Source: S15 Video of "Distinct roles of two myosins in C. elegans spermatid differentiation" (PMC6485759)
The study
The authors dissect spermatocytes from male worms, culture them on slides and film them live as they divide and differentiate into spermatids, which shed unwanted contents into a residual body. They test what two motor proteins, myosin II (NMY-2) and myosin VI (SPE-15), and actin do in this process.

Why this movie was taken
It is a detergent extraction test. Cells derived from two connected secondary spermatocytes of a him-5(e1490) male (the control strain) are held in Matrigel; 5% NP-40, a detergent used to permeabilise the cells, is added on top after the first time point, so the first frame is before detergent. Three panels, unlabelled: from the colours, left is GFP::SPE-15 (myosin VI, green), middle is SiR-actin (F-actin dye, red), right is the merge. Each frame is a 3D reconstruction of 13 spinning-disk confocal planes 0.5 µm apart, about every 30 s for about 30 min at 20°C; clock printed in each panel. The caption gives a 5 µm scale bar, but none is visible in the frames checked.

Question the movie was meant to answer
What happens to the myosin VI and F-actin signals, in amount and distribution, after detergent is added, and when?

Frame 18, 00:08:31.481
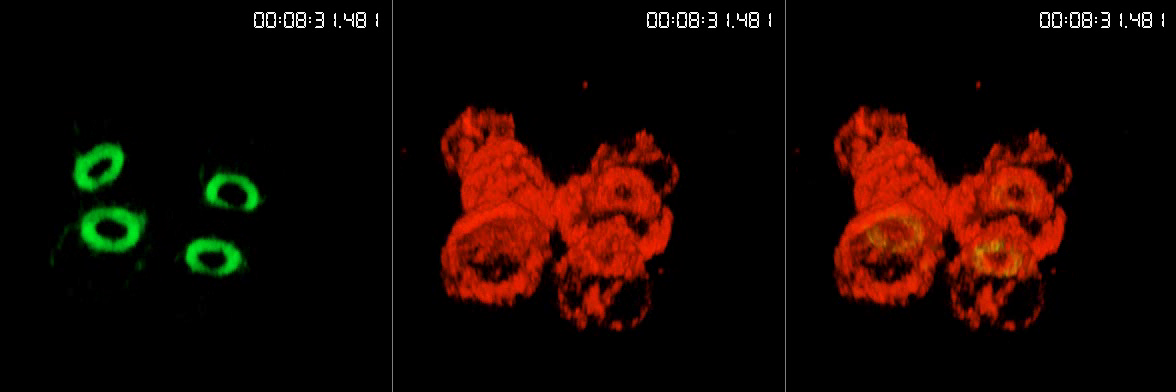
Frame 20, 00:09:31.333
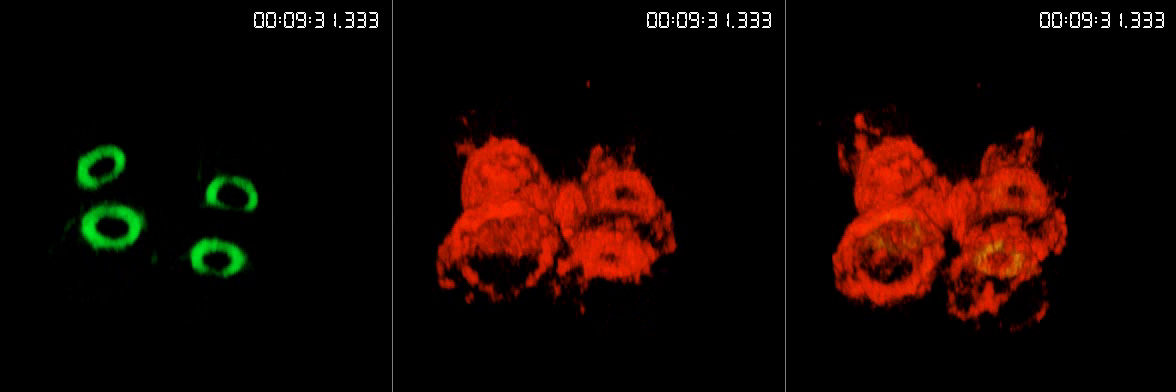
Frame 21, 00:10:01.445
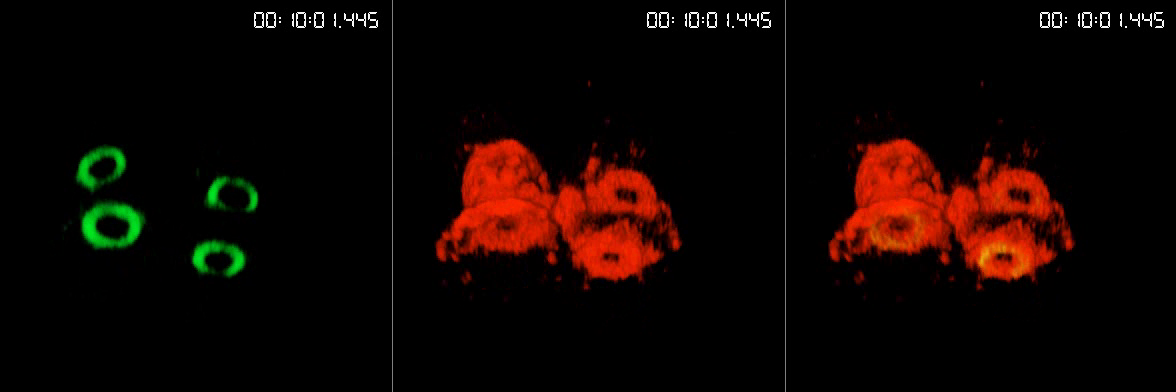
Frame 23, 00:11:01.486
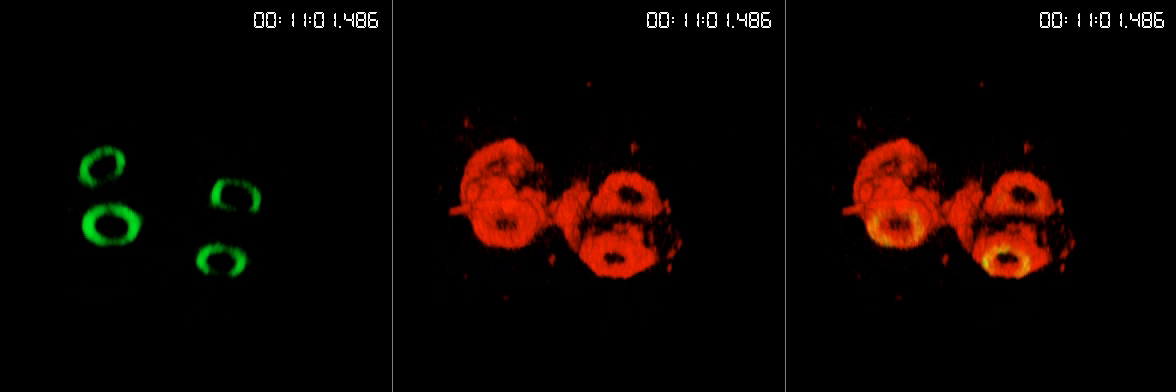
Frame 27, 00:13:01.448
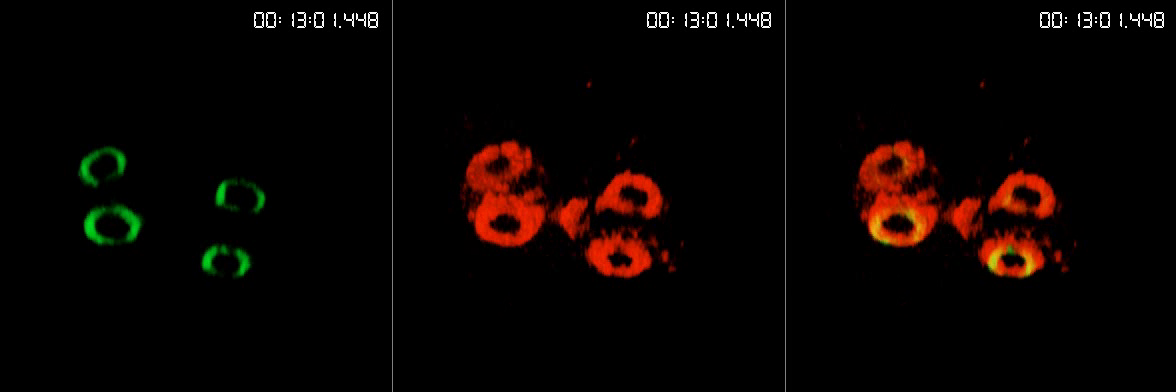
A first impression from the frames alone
Most myosin VI leaves necks that are still rich in F-actin, and a small remainder outlasts most of the actin. Seen: all four GFP::SPE-15 rings dim and thin quickly from about 8:30 to 13:00 while thick actin collars remain. They then fade slowly and are still visible at 29:31, when F-actin is reduced to patches. Established: myosins that have lost ATP normally bind actin tightly (rigor), so permeabilised cells should hold motor-bound myosin. Inference: the fast pool is probably held by its tail, membrane or adaptors, or is loosely trapped, and dissolving the membrane frees it. The resistant pool could be rigor-bound to a few filaments or held by another neck component. Residual ATP, dye competition and bleaching remain possible.

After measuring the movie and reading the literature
Detergent removes most ring myosin before ring actin
In the one filmed preparation, detergent made about two thirds of the displayed myosin VI signal vanish within about five minutes from all four necks joining developing worm sperm to their shared waste body, while the actin dye there was still strong, and a faint remainder then faded far more slowly.

Spermatids of male worms pinch off a residual body at necks rich in myosin VI (SPE-15) and F-actin. The authors added NP-40 and concluded that a stable actomyosin VI ring remains. The question is whether its two components leave together. The decisive tests, linear z-sums and extraction with ATP, apyrase or severed actin, cannot be run here; this is one preparation with four necks.

In the displayed signal they do not leave together. In 4 of 4 necks GFP::SPE-15 changes little until 8.5 min, falls to 25-41% of its 6-min level by 13 min, then slows from half-times of 2.3-3.6 min to 15-34 min. It reaches half its 8-min level at 10-12 min, SiR-actin at 15-16 min; the order survives eight measurement settings and an approximate un-saturation. One decay rate distorted by rendering does not reproduce it in the two rings simulated. Constant-rate bleaching cannot explain a fast phase that starts and stops, and two no-detergent movies lack it, though they are not matched controls. The thinning of the rings is mostly explained by display clipping, and red is close to its ceiling at the necks.

The late half of the claim is weaker. Displayed GFP outlasts SiR-actin robustly in 3 of 4 necks; ring 0 fails at strict thresholds. The published 2D image at 28 min shows no clear green. The dye rises after permeabilization and is later diluted, so fading red need not be vanishing actin.

What causes the fast loss is untested. It falls within minutes of spermatid ghosts and cortex vanishing, living collars overlap SiR-actin only partly, and neck enrichment needs GIPC. That favours release by dissolution. But neck by neck, ghost loss does not predict GFP loss (rank correlation -0.2, n=4), and sectors that kept GFP to 13 min had more actin dye. Membrane, adaptor, trapped cytosol and weakly bound motor cannot be told apart, nor can rigor binding of the remainder be shown. The remainder follows red around the ring in 4 of 4, partly through shared optics.

Fig 5E prints frames of this movie, so the dimming is visible there, but passages read do not describe or plot it. Myosin II rings surviving NP-40 are known, and soluble versus resistant fractions are an ordinary idea. What is left as new is narrow: in this preparation, most displayed SPE-15 leaves the 'detergent-resistant' ring before the actin dye does.

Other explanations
1. Bleaching, ~5% for the fast phase. Against: same 30-s interval gives slow loss before 8.5 min and half-times of 15-34 min after; bright neck GFP is roughly steady in S8 from 27 to 48 min and does not fall lastingly in S14. For: no matched control; may shape the slow tail.
2. Rendering alone, ~10%. For: explains most of the thinning and red saturation. Against: one rate cannot produce drop plus plateau (2 rings); order holds under 8 settings in 4 of 4 necks.
3. Dye loss instead of actin loss. SiR-actin is diluted by 10 ul detergent over ~4 ul gel (Methods) and its signal rises after permeabilization. About 50% that the late red fading misstates actin. Dye displacing myosin (~10%) not excluded: dye rises first.
4. Weakly actin-bound myosin released by residual ATP, or cytosol trapped in the collar, ~25%. Same timing expected; not separable here. The angular link of kept GFP with actin dye is compatible.
5. Remnant held without actin, ~20%. For: 11-16% of remaining GFP lies in sectors without displayed red in 3 of 4 rings and 55% in ring 0; from 20 to 29 min survival is related to red significantly only in ring 1 (rho 0.49, p=0.01; others 0.27, 0.19, -0.10, not significant). Against: residual GFP correlates with residual red by angle in 4 of 4 (rho 0.55-0.88), partly shared optics.
6. Drift or focus. Rings keep their diameter; slow z drift may cause ring 0 and 1's broken late arcs.

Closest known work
PMC6485759 (opened, source): nearest. Same movie and ring; reports that the joint SPE-15/F-actin ring resists detergent. Left as new: in 4 of 4 necks of this movie most displayed SPE-15 goes earlier than the actin dye, at two speeds.
PMC5584170 (opened): nearest independent case. S. japonicus rings in 0.5% NP-40 ghosts keep myosin II and can contract with ATP. Differs: myosin II, and no timed loss of a myosin fraction in passages read.
PMC3154908 (opened): Drosophila spermatid myosin VI needs both motor and globular tail to localise on actin cones; no live extraction found in passages read.
PMC11040104 (opened): SPE-15/HUM-3 motor; describes the PIP2-binding motif in human MYO6's tail; no spermatid extraction found in passages read.
PMC8021524 (opened): review repeating the SPE-15/actin ring.
Abstracts only: PMC5762158 (rigor structure), PMC10593786 (GIPC activation), PMC8908270 (GIPC regulation).

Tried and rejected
Ghost-by-neck order as support for membrane release: measured, came out against (rank correlation -0.2, n=4); earlier ring-1 claim withdrawn. Ring thinning as an outer pool: display clip reproduces most of it. Bleaching as the fast phase: rejected by rates before and after. One rate plus rendering: rejected by simulation in 2 rings. Late 'myosin outlasts actin' for all four: narrowed to 3 of 4, unsupported by the 2D panel. Actin-independent remnant: not established. Merge panel for timing: avoided, one-frame lag at three frames. Fig 5E 2D row judged by eye only; figures are not in the sandbox. Ten searches found no two-speed myosin VI extraction from such a ring; search covers titles and abstracts only.

